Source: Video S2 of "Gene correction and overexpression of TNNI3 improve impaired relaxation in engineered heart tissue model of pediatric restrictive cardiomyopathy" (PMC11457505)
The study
The authors made induced pluripotent stem cells (iPSCs) from a child with restrictive cardiomyopathy carrying a heterozygous TNNI3 mutation (R170W; TNNI3 is cardiac troponin I). They also made an isogenic line with the mutation corrected by CRISPR/Cas9, turned both into cardiomyocytes, and compared their calcium handling and mechanics.

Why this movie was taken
It shows the corrected, isogenic cardiomyocytes; a companion movie shows the R170W cells. Sorted cardiomyocytes were plated as a small dense spot on a fibronectin-coated glass-bottom dish, loaded with the calcium dye Calbryte 590 AM (red, brighter when cytosolic calcium rises), and electrically stimulated at 1 Hz. Live confocal imaging, 25x oil objective, 37°C. Single panel, one colour. There is no printed clock or scale bar, and the frame interval is not given. Identification rests on the file's caption; no label in the frames shows which cell line this is.

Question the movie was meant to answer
How does the calcium signal in the corrected cardiomyocytes change over time during 1 Hz stimulation, for comparison with the mutant cells?

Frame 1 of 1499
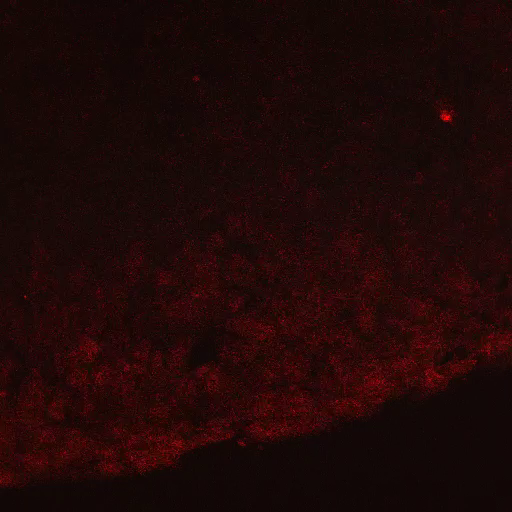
These are cardiomyocytes made from the patient's iPSCs after TNNI3 correction, packed into a dense multicellular sheet whose free margin borders bare, cell-free dish. In cardiomyocytes generally, each electrical pulse depolarises the membrane and opens L-type calcium channels, and the entering calcium triggers further release from the sarcoplasmic reticulum through ryanodine receptors. Calcium then binds troponin C, which lifts troponin I's inhibition of actin-myosin interaction, and the cells shorten. SERCA pumps and sodium-calcium exchange clear the calcium so that they relax. The R170W mutation strongly raises the calcium sensitivity of skinned fibres (PMC7077804), which could slow relaxation and, through calcium buffering by troponin, alter the calcium transient itself. These corrected cells supply the comparison on the same genetic background, and 1 Hz pacing fixes how much time they have to recover between beats.

The sheet is probably caught just as a transient begins, not at rest. Calbryte 590 is already clearly raised in the cells along the margin and fades to almost nothing toward the interior. A confocal builds its image line by line, so a pulse arriving partway through the scan would leave the lines scanned earlier still diastolic and those scanned later already bright. The gradient therefore need not mean that margin cells hold more calcium or fire first, and it gives no baseline.

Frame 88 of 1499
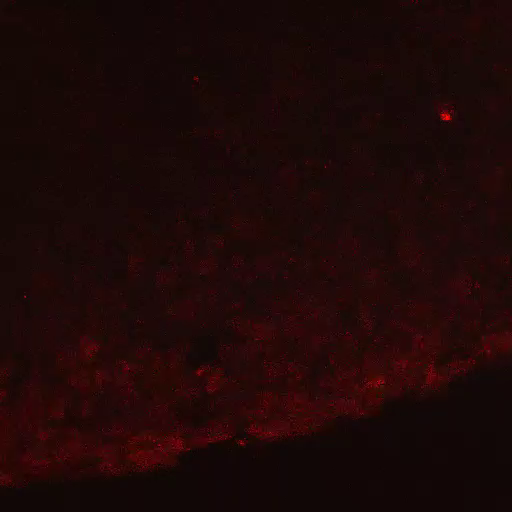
The corrected cardiomyocytes fired a calcium transient together, cleared it, rested, and are just beginning the next one. Calbryte 590 brightened across the sheet early in the interval, including interior cells that had been almost dark, and peaked near frames 7-10. It lost half of that rise by about frame 20 and nine-tenths by about frame 34, then settled slowly to a low, flat diastolic level held through frame 85. Such a shared rise fits sarcoplasmic reticulum release triggered by a pacing pulse, with gap junctions probably helping to synchronise neighbours. The fall fits calcium reuptake by SERCA and export by sodium-calcium exchange, with the slow tail perhaps including calcium leaving troponin and other buffers.

A compact bright spot in the interior, probably a dead cell or dye aggregate, kept a constant brightness, which argues against an illumination change. It was tugged slightly out of place as calcium fell and slid back soon after, so the surrounding cells contracted and relaxed.

At frame 88 the grainy signal returns along the margin while the interior is still diastolic. This is a fresh upstroke caught partway through a line-by-line scan, about 90 frames after the first. Without a frame interval, decay time cannot yet be given in seconds.

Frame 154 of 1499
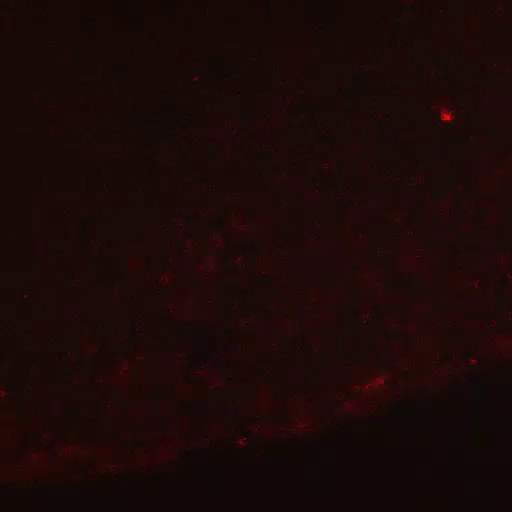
The corrected cardiomyocytes fired a second shared calcium transient and returned to diastole. The upstroke that opened at frame 88 carried Calbryte 590 steeply upward across both margin and interior, to about 70% of its peak by frame 91 and to the peak near frame 100. The signal lost about half of that rise over the next 10 frames, then declined more slowly to the same low level that preceded the beat. If this beat and the first answer successive 1 Hz pulses, about 90 frames make a second, which the next beat can test.

The asymmetry fits brief, regenerative ryanodine-receptor release followed by longer removal through SERCA and sodium-calcium exchange. During decay, small rounded patches stay bright after their surroundings dim. These could be nuclei, where calcium typically falls later than in cardiomyocyte cytosol, or cells with slower clearance or more dye. The sheet then stays dim, so most cells complete their recovery before another release.

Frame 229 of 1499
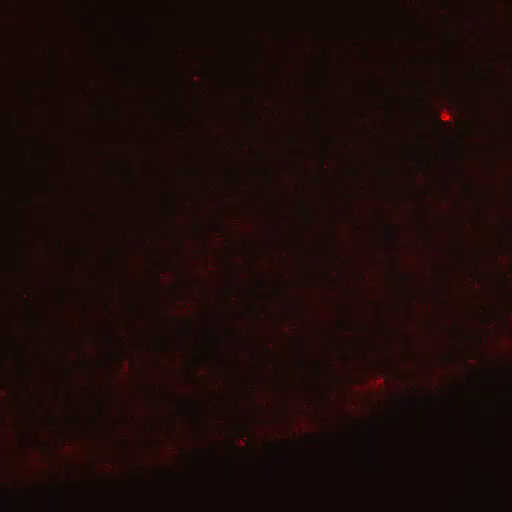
The corrected cardiomyocytes completed a third shared calcium transient, which supports regular pacing. After a quiet diastole, Calbryte 590 began to rise around frame 178, about 90 frames after the previous onset. If each pulse captures the sheet at 1 Hz, a beat lasts about 90 frames.

At the very start of the rise only the part of the sheet nearest the margin is bright, with a boundary that follows the scan lines and not the slanting outline of the tissue. This marks where the line-by-line scan had reached when the cells fired, so it is not a wave spreading inward. By frame 191 most cells are bright, probably reflecting triggered sarcoplasmic reticulum release. A few dark patches may be gaps, poorly loaded cells or non-responders.

About 70% of the rise is gone by frame 204, leaving scattered slower-fading patches, and about 90% by frame 211. The sheet is near its earlier diastolic level by frame 229. SERCA and sodium-calcium exchange thus probably clear most calcium in little more than a third of a cycle, with no visible diastolic build-up across these beats.

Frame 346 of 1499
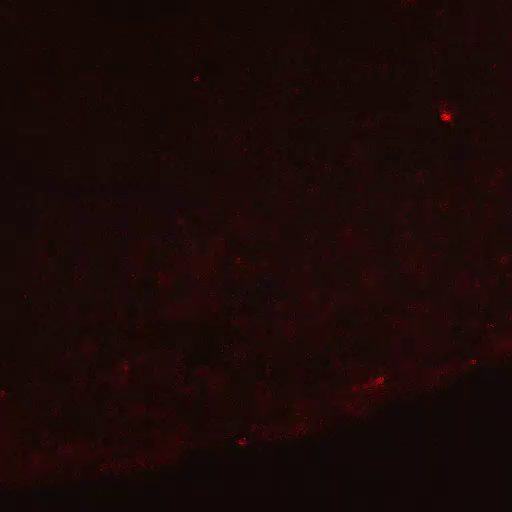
The corrected cardiomyocytes fired a fourth shared calcium transient on schedule and are back at their diastolic low. The onset, around frame 268, comes about 90 frames after the previous one. That supports the estimate of roughly 90 frames per beat and one response to each pulse, if pacing is 1 Hz.

Calbryte 590 again appears first in the last-scanned part of the sheet, beside the margin, and the whole sheet is bright by the next scan at frame 271. The boundary now lies nearer the last scan lines than in the previous beat, which is what a scan running slightly out of step with the pulses would give; an inward-conducting wave would keep its place.

At frame 287 many small, rounded bodies outshine their surroundings. As the cytosol has already begun clearing, this fits nuclei lagging behind it, though uneven dye loading remains possible. About 90% of the rise is gone by frame 302-304, so SERCA and sodium-calcium exchange probably do the bulk of removal in little more than a third of a cycle. The slow remainder fades to a flat diastolic level well before frame 346, with no visible build-up or missed beat.

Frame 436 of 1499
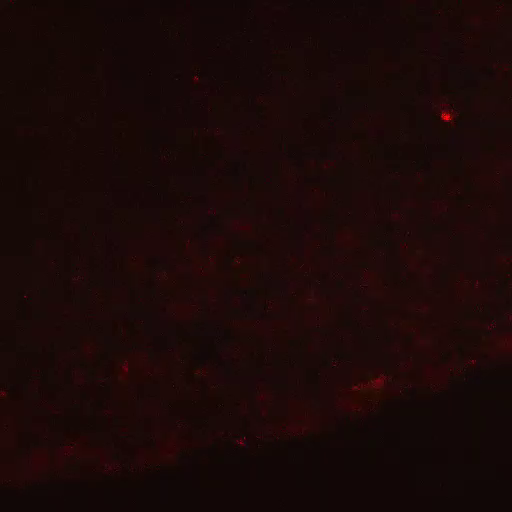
The corrected cardiomyocytes fired a fifth shared calcium transient, then spent the rest of the cycle recovering. The upstroke began between frames 346 and 361, in line with the roughly 90-frame rhythm, so the sheet still appears to follow each pulse.

By frame 361 both margin and interior cells have brightened together, within about one scan of rest, as expected if the pulse excites the whole sheet nearly at once. Calbryte 590 is still high at frame 376, but most cells have dimmed by frame 391, consistent with rapid removal, probably mainly by SERCA with help from sodium-calcium exchange.

Rounded patches again outlast their surroundings at frame 391, this time clearly during decay. That strengthens the case for delayed clearance, in nuclei or slower cells, over uneven loading alone. An elongated margin patch stays bright through diastole, perhaps a heavily loaded or calcium-overloaded cell. Elsewhere, the sheet is as dim as before the beat, without diastolic build-up.

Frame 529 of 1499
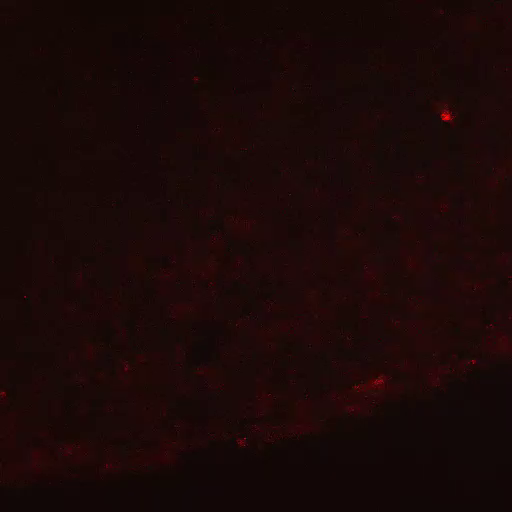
The corrected cardiomyocytes fired a sixth shared calcium transient and are back in diastole, still following what is probably each 1 Hz pulse. The onset falls between frames 436 and 451, again about 90 frames after the last. By frame 451, margin and interior cells are already bright together, so any conduction delay is too short to resolve here.

Calbryte 590 stays at about two-thirds of its peak rise at frame 467, but most cells have dimmed by frame 483, when about nine-tenths of the rise is gone. The bulk of calcium removal, probably led by SERCA, therefore ends about 33 frames after onset, a little over a third of a cycle. Scattered rounded patches lag again and fade by frame 513, leaving a quiet diastole without visible build-up.

The elongated margin patch stands out in diastole but blends with its neighbours at the peak. A responsive cell with extra dye should outshine them then, so this slightly favours persistently raised calcium or trapped dye with little transient.

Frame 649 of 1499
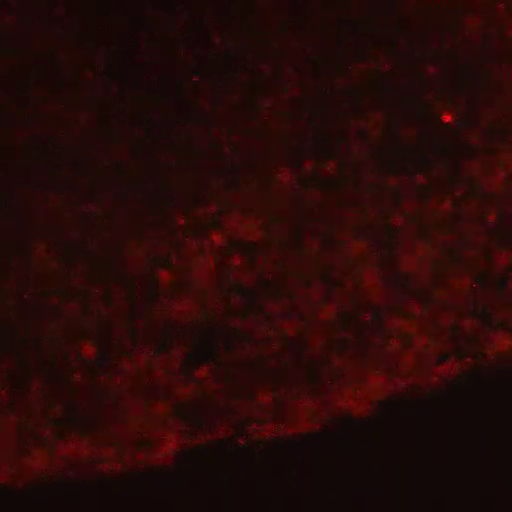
The corrected cardiomyocytes completed a seventh shared calcium transient, rested, and are now in the early decay of an eighth. At frames 559 and 649, Calbryte 590 shows almost the same brightness and cell-by-cell pattern. That match, 90 frames apart, supports the estimated beat length and suggests stable release and clearance, with no obvious alternation between strong and weak transients.

The eighth upstroke falls between frames 627 and 638, when margin and interior cells go from dim to near peak together, as expected for rapid ryanodine-receptor release. By frame 649 the sheet has dimmed and become patchier, probably because SERCA is already lowering cytosolic calcium unevenly.

The seventh beat began near frame 540. Its signal had lost over four-fifths of its rise by frame 570 and nine-tenths by about frame 573, some 33 frames after onset. Bulk clearance again takes a little over a third of a cycle. A slower tail and quiet diastole follow, without visible build-up.

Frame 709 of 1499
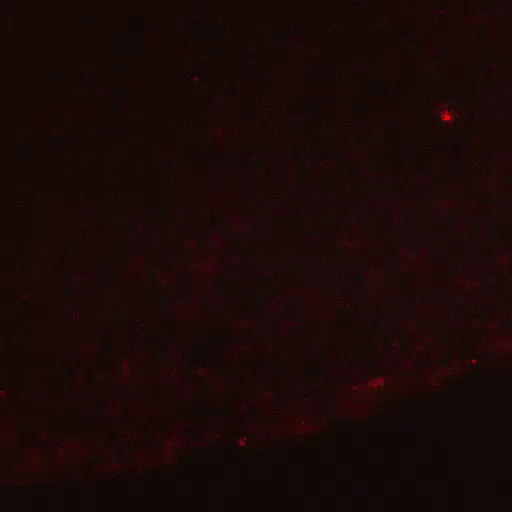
The corrected cardiomyocytes finish clearing the eighth transient and then rest, with no new release before frame 709. About four-fifths of the Calbryte 590 rise is lost by frame 659, some 28 frames after onset, and about nine-tenths by frame 664. Bulk removal, probably led by SERCA, thus again ends a little over a third of a cycle after release.

Removal then slows. Rounded patches in the interior and margin persist at frame 659 and fade into their surroundings by about frame 689, as expected if nuclei or slower cells lag, or if calcium is leaving troponin and other buffers. From frame 689 to 709 most cells change little, so diastole appears to include a plateau before the next pulse, expected around frame 720.

The elongated margin patch re-emerges as its neighbours dim and then stays nearly steady, again favouring trapped dye or persistently raised calcium. Without the frame interval or the mutant recording, these timings cannot show whether correction speeds clearance.

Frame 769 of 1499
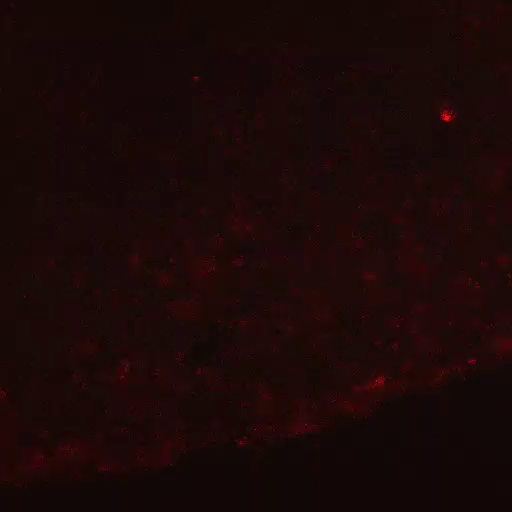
The corrected cardiomyocytes fired a ninth shared calcium transient and are now at the end of its slow tail. The onset falls between frames 719 and 729, within the predicted window, so the sheet probably still captures every 1 Hz pulse. By frame 729, margin and interior are bright together, as expected for rapid, triggered sarcoplasmic reticulum release.

Calbryte 590 has already dimmed by frame 739 and lost over four-fifths of its rise by frame 749, about 29 frames after onset, and nine-tenths by about 754, again consistent with SERCA-led removal in a little over a third of a cycle. Rounded patches then fade slowly. Some cells at frame 769 remain slightly brighter than at frame 709, so about half a cycle after onset recovery is nearly but not fully complete.

The elongated margin patch is lost among its neighbours as soon as they brighten and stands out again by frame 749 as they dim. It shows no clear transient of its own, which still favours trapped dye or persistently raised calcium.

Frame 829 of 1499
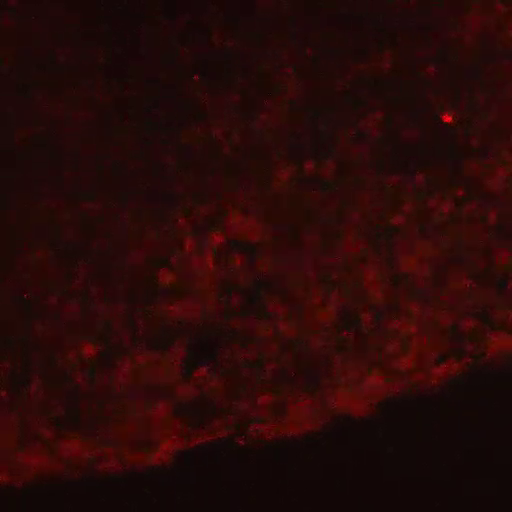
The corrected cardiomyocytes finish recovering from the ninth transient, rest, and fire a tenth that is already decaying by frame 829. The tail of the ninth fades between frames 769 and about 789, after which most cells hold a nearly flat, low Calbryte 590 signal until at least frame 809. Release and removal thus appear balanced for roughly a quarter of the cycle, giving troponin a low-calcium period in which relaxation is possible, though force is not measured here.

The next upstroke falls between frames 809 and 819, again 90 frames after the last, with margin and interior bright together. From rest to near peak takes no more than about a ninth of a cycle, as expected for regenerative ryanodine-receptor release. By frame 829 the sheet is dimmer and patchier, probably because SERCA-led removal proceeds unevenly among cells. The dark patches that persist at frame 819 remain gaps, poorly loaded cells or non-responders.

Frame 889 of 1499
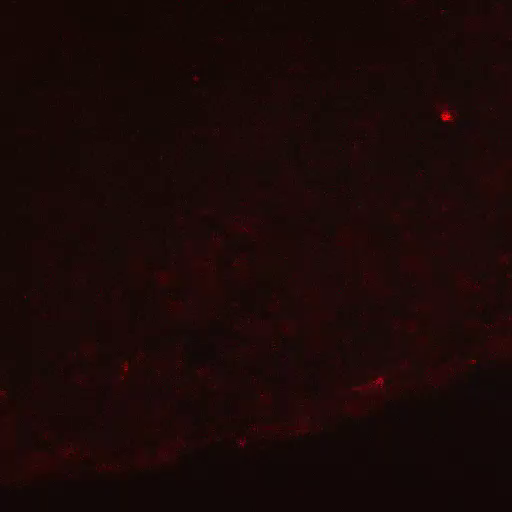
The corrected cardiomyocytes clear the tenth transient and then rest, with no new release before frame 889. About a quarter of the Calbryte 590 rise remains at frame 839, where rounded patches outlast their dimmer surroundings. About a tenth remains near frame 844, some 33 frames after onset, and still less at frame 849. The fast phase again ends in a little over a third of a cycle. It probably reflects SERCA working while cytosolic calcium is high, and the slower fade to about frame 869 its declining rate as calcium falls, plus release from buffers.

From frame 869 to 889 the sheet is nearly flat, again showing a diastolic plateau without visible build-up. The elongated margin patch becomes distinct between frames 849 and 859 as the cells around it dim, so it is unmasked by their recovery. The compact spot in the interior, which has constant brightness, is displaced most around frames 835-839 and is nearly back by about 850. The tissue therefore relaxes while the last of the calcium signal is fading.

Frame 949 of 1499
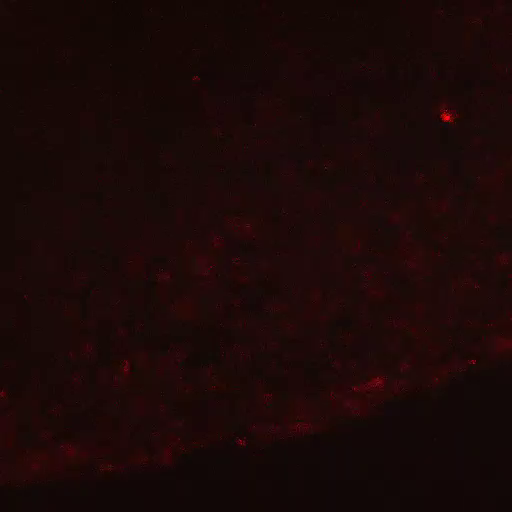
The corrected cardiomyocytes fired an eleventh shared calcium transient and are now in its slow tail. The onset falls between frames 899 and 909, 90 frames after the last, so the sheet probably still answers every 1 Hz pulse. Margin and interior cells are bright together at frame 909, fitting synchronised, triggered sarcoplasmic reticulum release.

Calbryte 590 has dimmed unevenly by frame 919, remains in scattered patches at 929 and is mostly gone by 939. About nine-tenths of the rise has been removed by about frame 934, some 33 frames after onset, matching the earlier beats and probably SERCA-led. The small remaining decline to frame 949 fits slower pumping and release from buffers.

The margin becomes notched while calcium is high and smooths by frame 939, when the elongated patch reappears, still compact; by 949 it has regained its longer shape as the surrounding signal fades. The steady interior spot is pulled furthest around frames 925-929, when about three-quarters of the calcium rise is already gone, and then slides back. Contraction therefore outlasts the calcium peak, and mechanical recovery trails the calcium fall.

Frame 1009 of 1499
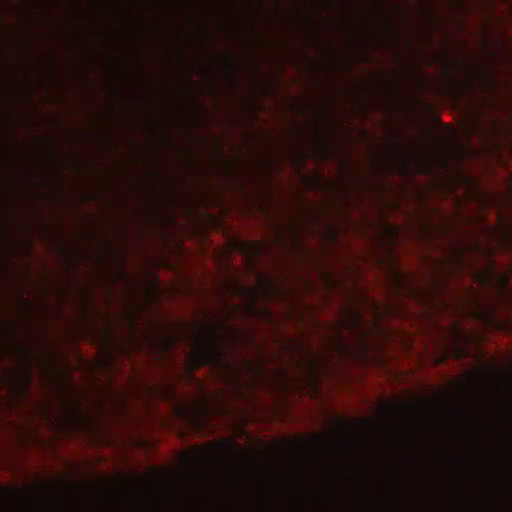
The corrected cardiomyocytes finish recovering from the eleventh transient, rest, and fire a twelfth that is already decaying by frame 1009. Calbryte 590 loses a little more signal by about frame 959, then stays nearly flat through frame 988, so the cells again reach a diastolic plateau well before the next pulse. The upstroke falls between frames 989 and 999, 90 frames after the last, with margin and interior bright together. This fits every pulse triggering synchronised sarcoplasmic reticulum release, with no visible missed beat or alternation.

By frame 1009 the interior has dimmed into patches, consistent with SERCA-led removal that varies between cells, while rounded bodies lag. The margin is already notched at frame 999 and remains so at 1009 despite falling calcium, so shortening probably starts within about 10 frames of release and outlasts the calcium peak. A compact margin speck, steady through diastole, is hard to pick out at the peak, as is the elongated patch. Brighter neighbours can account for both, so neither shows material leaving the focal plane.

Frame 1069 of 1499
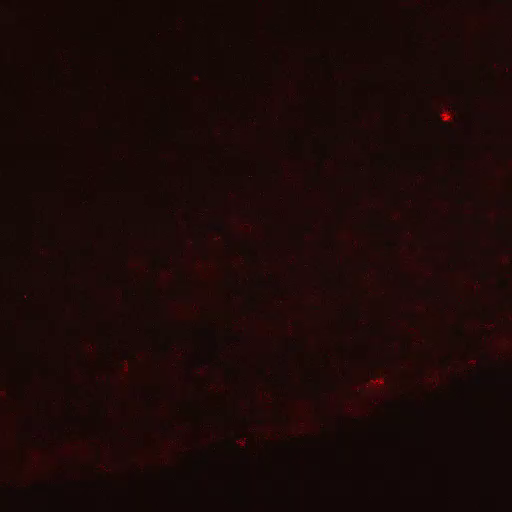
The corrected cardiomyocytes clear the twelfth transient and then rest, with no new release before frame 1069. About a quarter of the Calbryte 590 rise remains at frame 1019 and under a tenth by 1029. Bulk removal, probably led by SERCA, again ends about 33 frames after onset, a little over a third of a cycle. Rounded patches outlast their surroundings and largely fade by frame 1049, fitting delayed nuclear clearance or slower cells. Most cells then change little through frame 1069, so the sheet reaches its diastolic plateau without visible calcium build-up.

The margin smooths as calcium falls. Its compact speck stands out by frame 1019, while nearby cells are still moderately bright, whereas the elongated patch reappears around 1029 and lengthens by 1039. The different timings are explained by how quickly the cells around each one dim. The steady interior spot, displaced most around frame 1017, is back near its resting place by about frame 1035, so relaxation is nearly complete before the slowest calcium signal has gone. Troponin is probably releasing calcium during this period, although the dye cannot show that directly.

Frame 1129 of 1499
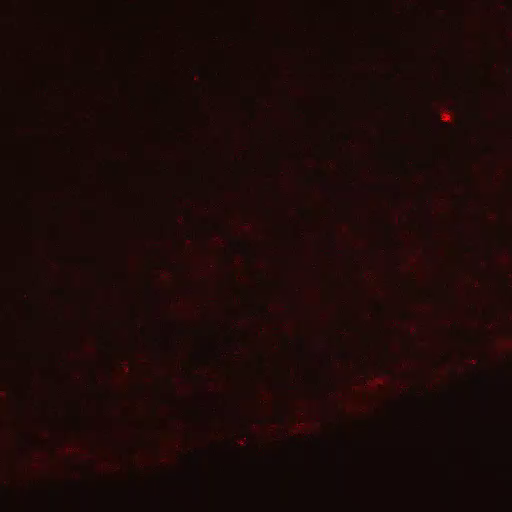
The corrected cardiomyocytes fired a thirteenth shared calcium transient and are now in its slow tail. The onset falls between frames 1079 and 1089, keeping the 90-frame spacing, so the sheet probably still answers each pulse with synchronised sarcoplasmic reticulum release. Calbryte 590 has dimmed by frame 1099, persists as rounded patches at 1109 and is mostly gone by 1119. If 90 frames equal one second, removal of nine-tenths of the rise, probably SERCA-led, takes about 0.37 s. Some cells remain slightly brighter at frame 1129 than before the pulse, as expected before the diastolic plateau.

Cells far from the margin darken first. They also peak dimmer, but even relative to their own peaks they lose half the signal about 2-3 frames sooner than margin cells, outside the rounded bodies. That small lead fits slightly slower clearance at the margin, although cells moving there could contribute. The margin is notched at frames 1089 and 1099 and smoother by 1119, consistent with contraction followed by relaxation. The elongated patch becomes distinct again as the calcium around it falls, so unmasking is enough to explain its return.

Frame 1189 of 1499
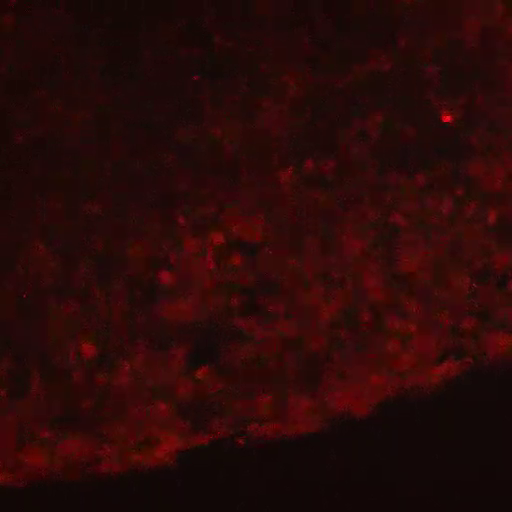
The corrected cardiomyocytes finish recovering from the thirteenth transient, rest, and fire a fourteenth that is already decaying by frame 1189. The slow tail fades by about frame 1149, and Calbryte 590 then stays low and nearly flat until at least frame 1169, so diastole again shows no visible calcium build-up. The upstroke falls between frames 1169 and 1179, 90 frames after the last, with margin and interior bright together, as expected if each pulse triggers synchronised sarcoplasmic reticulum release.

By frame 1189 the cytosol has dimmed unevenly, probably through SERCA-led removal. Several rounded bodies now standing out occupy the same sites as the faint patches left in the previous beat's tail. Late clearance therefore appears to be a stable local property, as nuclei or particular slow cells would produce, though heavier dye loading could contribute. Dark interior patches also persist from peak into decay, consistent with gaps or unresponsive cells. The margin is notched again, fitting contraction.

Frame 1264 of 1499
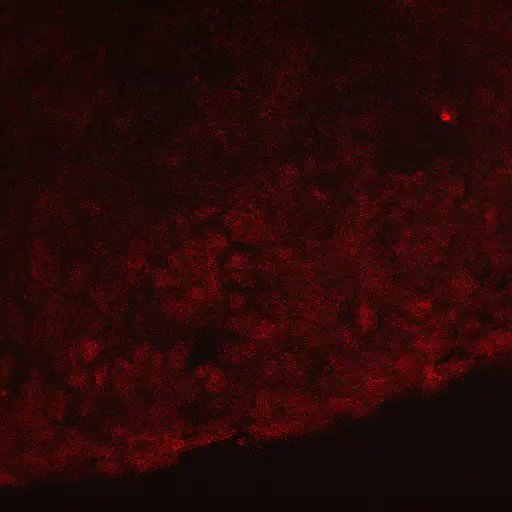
The corrected cardiomyocytes finish clearing the fourteenth transient, rest, and are caught early in a fifteenth. Calbryte 590 has lost about 85% of its rise by frame 1201, some 29 frames after onset, and nine-tenths by about 1205, consistent with probable SERCA-led removal in a little over a third of a cycle. Rounded patches fade by about frame 1227, and the signal then stays low through frame 1251, with no visible diastolic build-up. Margin and interior are bright together by frame 1264, when the sheet has reached more than half of its usual peak rise after being at rest about 5 frames earlier, as expected for synchronised ryanodine-receptor opening.

Several small bodies that were conspicuous during decay at frame 1189 do not stand out in this early rise. Heavier dye loading alone would brighten them in both phases, so this favours nuclei or slow cells lagging behind cytosol. In human stem-cell-derived cardiomyocytes, nuclear calcium starts to rise with the cytosol but both rises and falls more slowly (PMC6466844). At least one body is bright in both, leaving loading possible there.

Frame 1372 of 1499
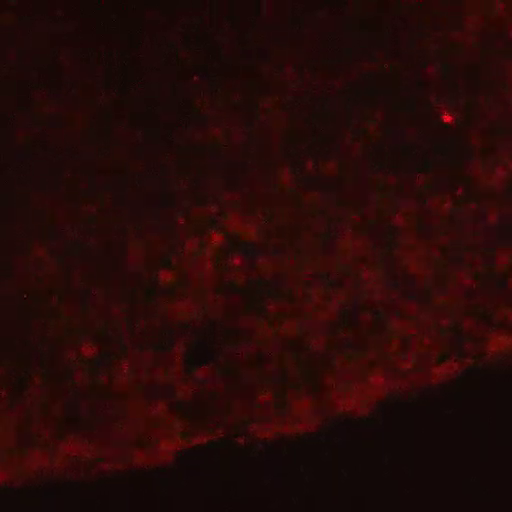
The corrected cardiomyocytes finished the fifteenth transient, rested, and fired a sixteenth that is now decaying. Calbryte 590 has nearly the same distribution early in both rises (frames 1264 and 1354) and 18 frames later in both decays. The match, 90 frames apart, supports one release per pulse with stable gain, and bodies that are bright late recur at the same sites.

In the fifteenth beat, with onset near 1262, the cells still held more than half of the rise 18-20 frames later and under a tenth by 38, consistent with probable SERCA-led removal. The quiet plateau at 1318-1336 shows no visible diastolic build-up.

The margin looks more notched 18 frames after each early rise, though part of its change of outline appears at once, simply because cells near the edge brighten unequally. Firmer evidence of shortening comes from debris of steady brightness. A margin speck shifts within about 10 frames of release, while a spot in the interior does not move clearly until calcium has peaked and is pulled furthest about 26 frames after release. Movement therefore follows calcium, as expected once calcium reaches troponin C. The elongated patch blends with brightening neighbours from the first scan of the rise, so their brightness masks it.

